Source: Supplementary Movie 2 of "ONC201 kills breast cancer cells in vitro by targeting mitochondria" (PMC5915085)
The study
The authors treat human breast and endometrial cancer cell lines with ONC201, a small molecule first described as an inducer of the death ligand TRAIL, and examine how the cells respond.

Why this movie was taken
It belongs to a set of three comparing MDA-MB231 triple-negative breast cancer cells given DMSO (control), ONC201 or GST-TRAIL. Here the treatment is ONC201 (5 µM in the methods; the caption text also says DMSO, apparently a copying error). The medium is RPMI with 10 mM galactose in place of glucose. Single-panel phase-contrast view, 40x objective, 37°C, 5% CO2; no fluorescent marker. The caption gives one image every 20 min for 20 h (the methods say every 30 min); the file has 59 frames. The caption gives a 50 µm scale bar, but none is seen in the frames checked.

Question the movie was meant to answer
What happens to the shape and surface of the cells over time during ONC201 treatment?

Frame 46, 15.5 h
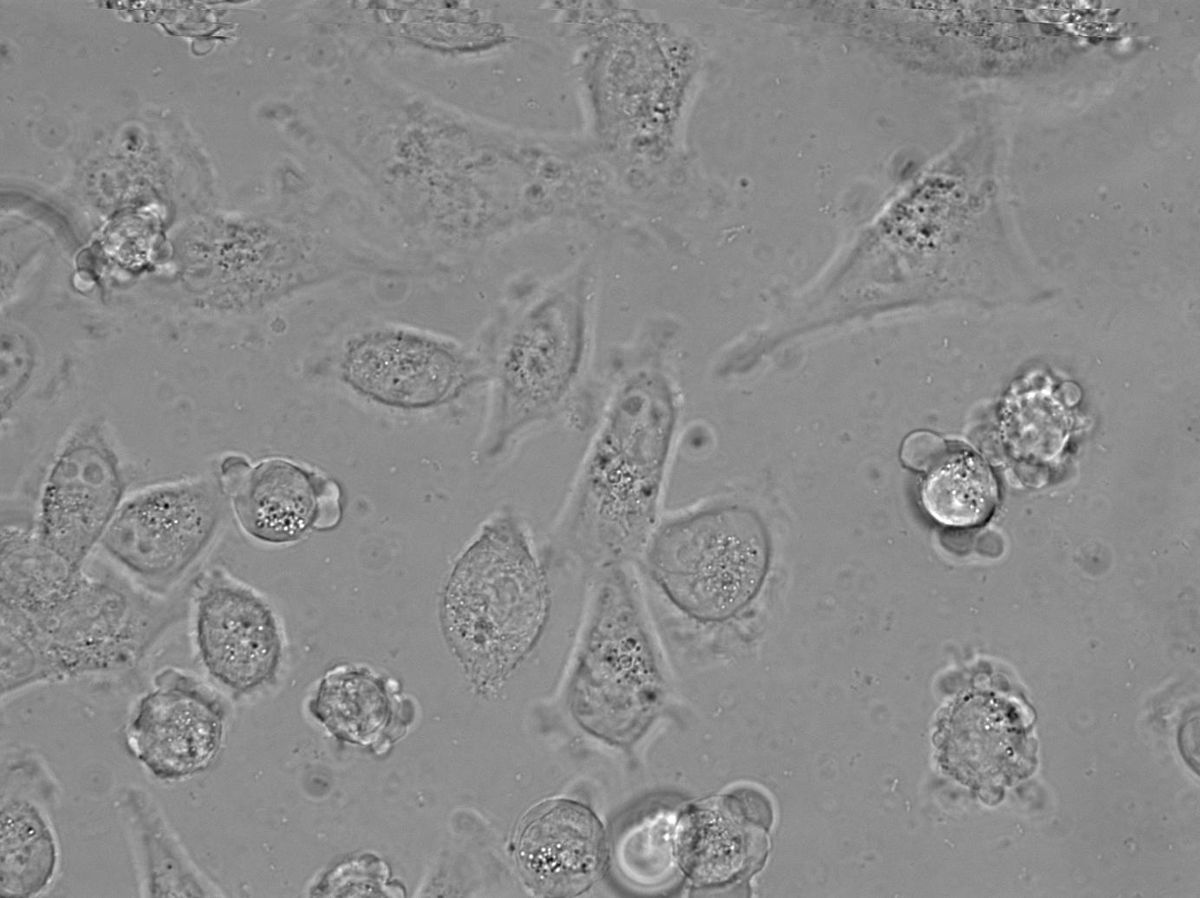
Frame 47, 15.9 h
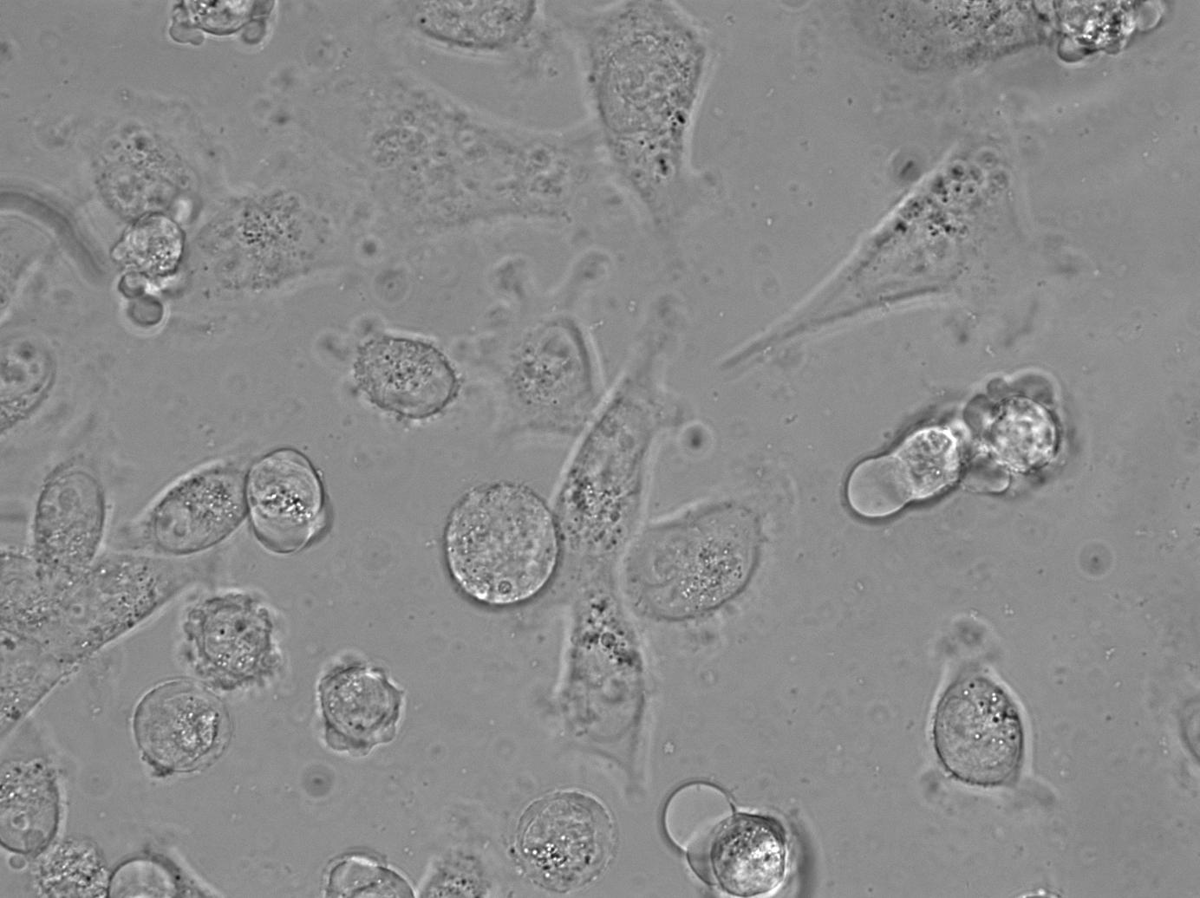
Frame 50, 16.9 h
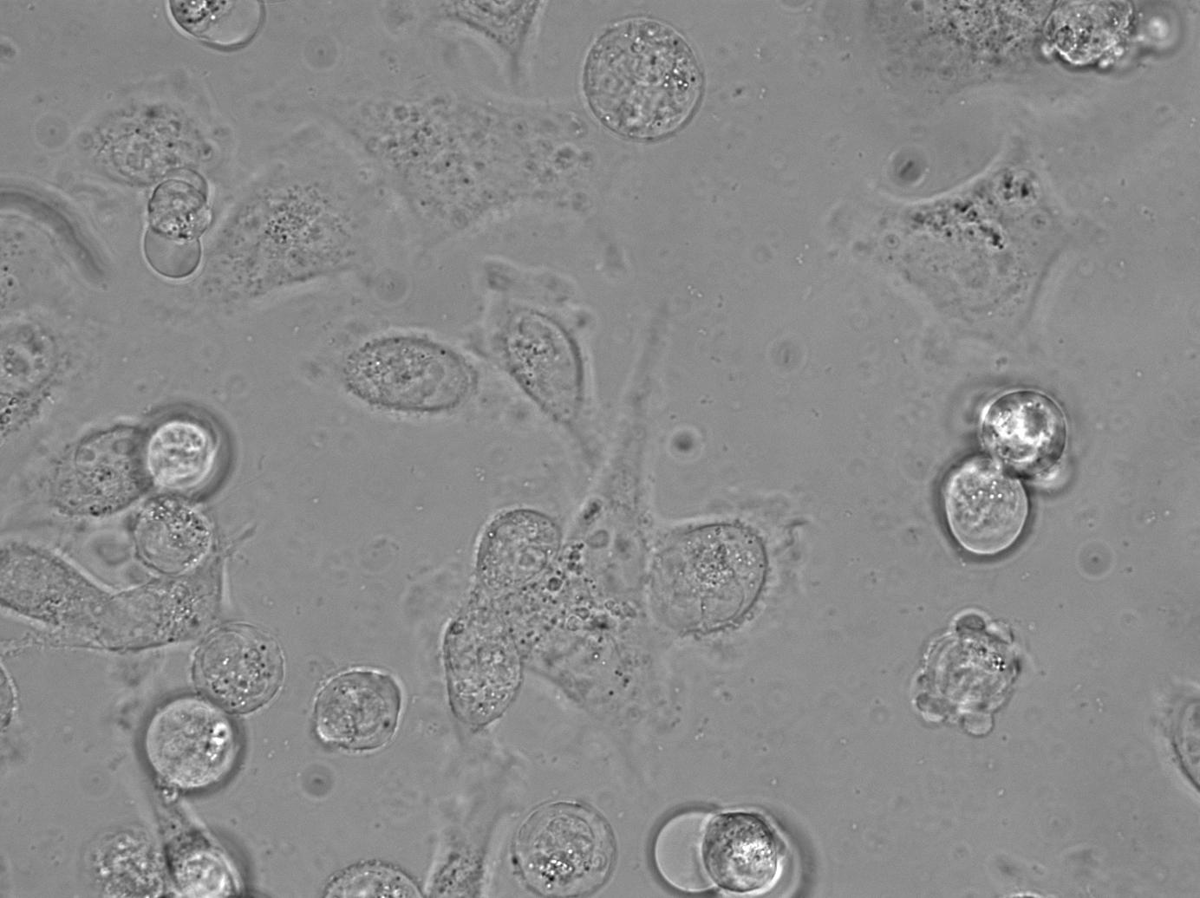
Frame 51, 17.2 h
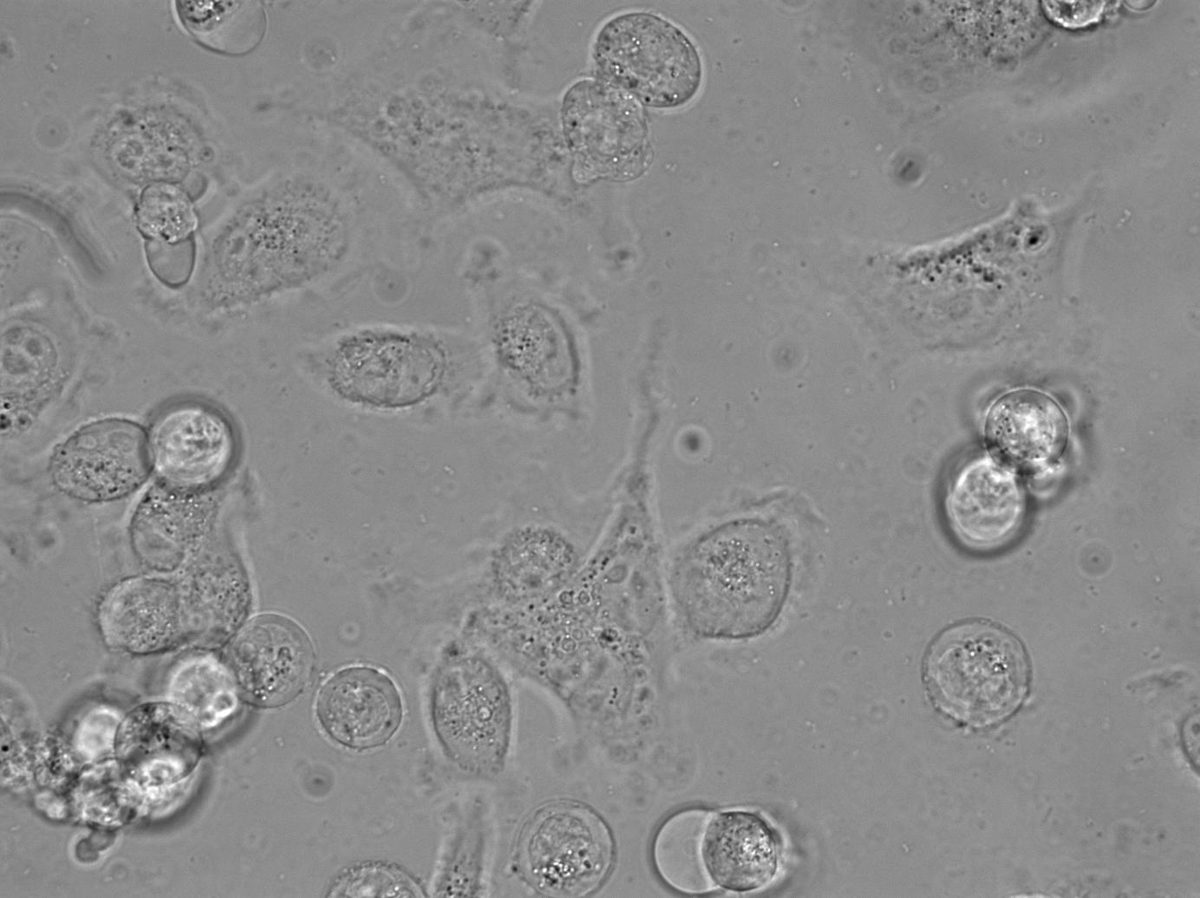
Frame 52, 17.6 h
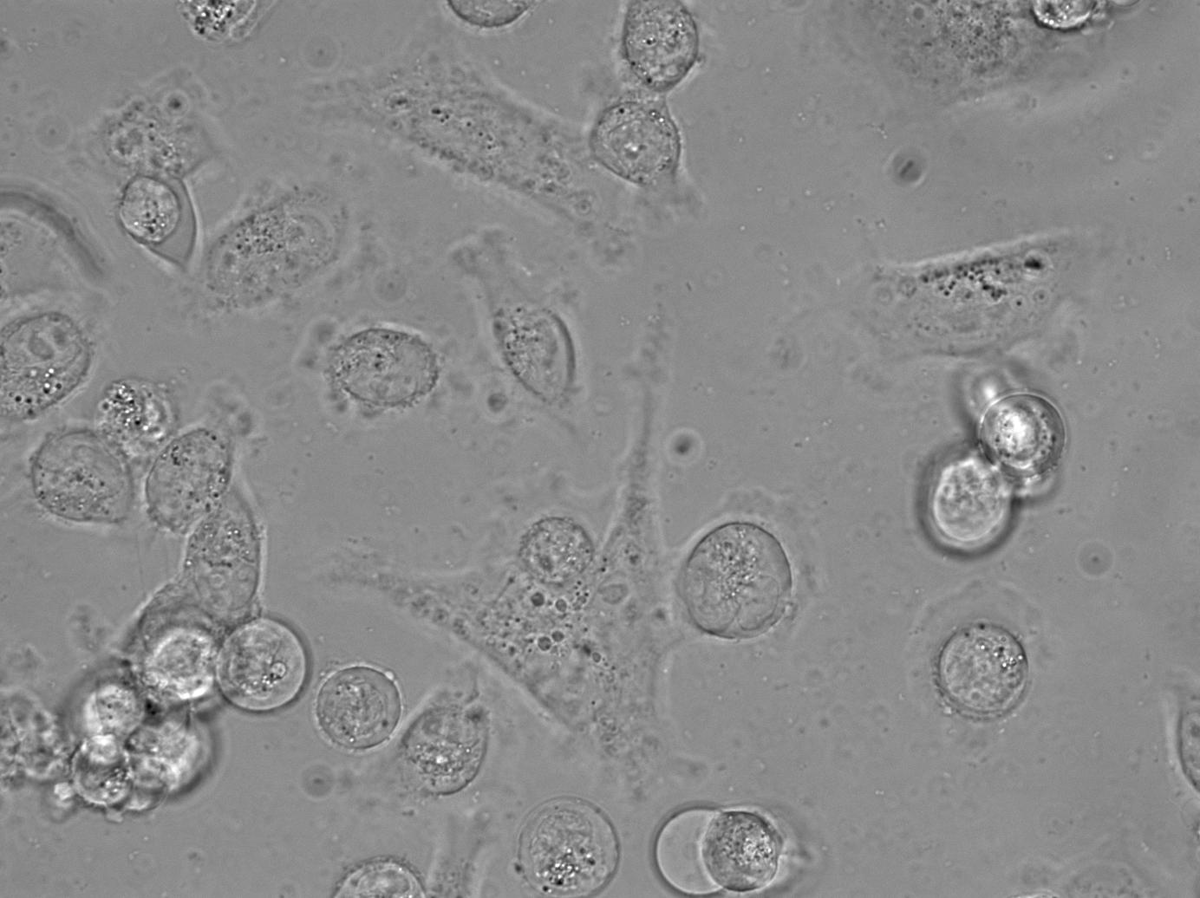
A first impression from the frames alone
One cell repeats whole-surface blebbing and smoothing at least three times. Frames: the cell blebs all over at 15.5 h, is a smooth oval with thin attachments at 15.9 h, blebs again at 16.6-16.9 h, is smooth at 17.2 h, puts out a skirt at 17.6 h, blebs at 18.3-19.0 h and is a nearly smooth sphere to 20.0 h. The bouts are about 1-1.5 h apart. Established: single blebs retract in minutes through cortical actin and myosin, so hour-scale bouts need a slower control. Inference: contractility or ATP supply may relax and recover around a threshold, so full-surface blebbing here does not mark commitment to death. The last smooth state has a pale rim and may be blistering rather than repair.

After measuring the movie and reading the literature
A drug-free cancer cell blebs, smooths, blebs again
In what proves to be the drug-free control movie, 1 of 8 blebbing breast cancer cells followed in glucose-free medium clearly covered itself in blebs three times in about four hours and became smooth in between; why it did so, and whether it lived, is not seen.

What is missing comes first. The cause and the fate of this cell are untested: there is no actin, RhoA, ATP, calcium, caspase or dye marker, images come about every 20 minutes, and none of this can be repaired from the files.

The alternation itself is real in one cell, 1 of 8 blebbing cells followed in this movie. A triangular cell at 15.2 h is blebbed all over in the next frame, then smooth with thin attachments, blebbed at 16.6-16.9 h, smooth with a skirt or protrusion at 17.2-17.9 h, scalloped and blebbed at 18.3-19.0 h, and smooth with a pale rim to the end. Its granule cluster identifies it. A perimeter-texture score follows (peaks 12.5, 13.1, 15.4; troughs 7.1, 6.6, 4.3; empty field 2.9). Against it, a smooth mitotic cell scores 10.6, smooth frame 47 slightly exceeds blebbed frame 56, and contour roughness did not separate the states. Sharpness in one background patch averages 0.98 in smooth and 0.90 in blebbed frames, although the whole frame shows no difference; the blebs are discrete outlines, so focus is an unlikely cause. One neighbour may show two bouts; the other six show none that I could establish.

The treatment label is wrong. The supplement's still for the DMSO movie is frame 39 of this file; the ONC201 and TRAIL stills show the cells of s003 and s004. This cell received no ONC201. In the true ONC201 movie about seven cells followed go from blebs to balloon, none resuming, though not all rupture. In the TRAIL movie, seen only in overview, one cell may pause and resume, which weakens any idea that pausing means safety.

The likeliest account, by inference, is a stressed, weakly attached cell in glucose-free medium that alternates between contractile rounding and failed re-attachment. Untreated cells in galactose plot at about 65-72% of the glucose value by 72 h, and other control cells bleb, balloon or die. Slow death with pauses is a strong rival: one neighbour went from blebs to a smooth pale-rimmed sphere to a corpse, while another pale-rimmed cell stayed intact and re-tightened.

So for one cell, full blebbing was followed by smoothing without lysis for 4.5 h. Freedom from commitment to death, an ATP threshold and a rhythm are not shown. Reversible blebbing is known: the nearest paper opened, PMC10329692, shows full recovery after a stressor is washed out. Only the repeated, unprompted bouts remain, a small variation. The practical point is that this galactose control contains blebbing and ballooning cells.

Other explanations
1. Slow death with pauses, the last pale-rim state being swelling (about 30%; can overlap with the best explanation). For: a neighbour passed from blebs f42-50 to a smooth pale-rimmed sphere f51-54 to a granular corpse f55; a possible bleb-smooth-bleb cell exists under TRAIL, where cells are dying; pale rims resemble ONC201 ballooning. Against: skirts at f52-53; another pale-rimmed cell stayed intact f46-55 and re-tightened f57-59. 
2. Continuous blebbing sampled at quiet instants (about 10%). For: 20 min sampling. Against: smooth states last 2-3 consecutive frames, with attachments or skirts. 
3. Focus artefact (under 3%). For: weak association in one background patch (0.98 v 0.90). Against: no whole-frame difference, discrete bleb outlines. 
4. Mitosis (under 3%): no division in 14 frames. 
5. ONC201 effect: excluded by the supplement stills.

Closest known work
Nearest opened: PMC10329692. Neuronal cell lines recover fully from profound blebbing after ethanol is washed out. Same: blebbing is reversible. Different: one cycle, triggered by removing the stressor, with full recovery and markers. Left as new: three unprompted cycles in one drug-free rounded cell, without recovery of shape or any marker; a small variation. 
Abstracts only, not opened: PMC5655817 and PMC6170572, anastasis after stimulus removal; PMC4632591, oscillatory expansion and retraction of individual blebs; PMC10778383, only a subset of HT1080 cells bleb. PMC3899331 (opened): Vpr-induced rounding and death; not close.

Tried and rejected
Contour roughness and solidity failed and were replaced by the perimeter-texture score, valid only within a cell. I first called focus unrelated to the bouts; re-averaging a check gives a weak association in one background patch, now reported. I first called TRAIL blebbing persistent; one cell there may pause and resume. Splicing and mitosis rejected. ONC201 rejected on the supplement stills. Nine searches gave no report of hour-scale alternation; this open subset is weak evidence of absence. Not done, with no calls left: blind scoring, the texture score on all control cells, frame-by-frame tracking in s004.

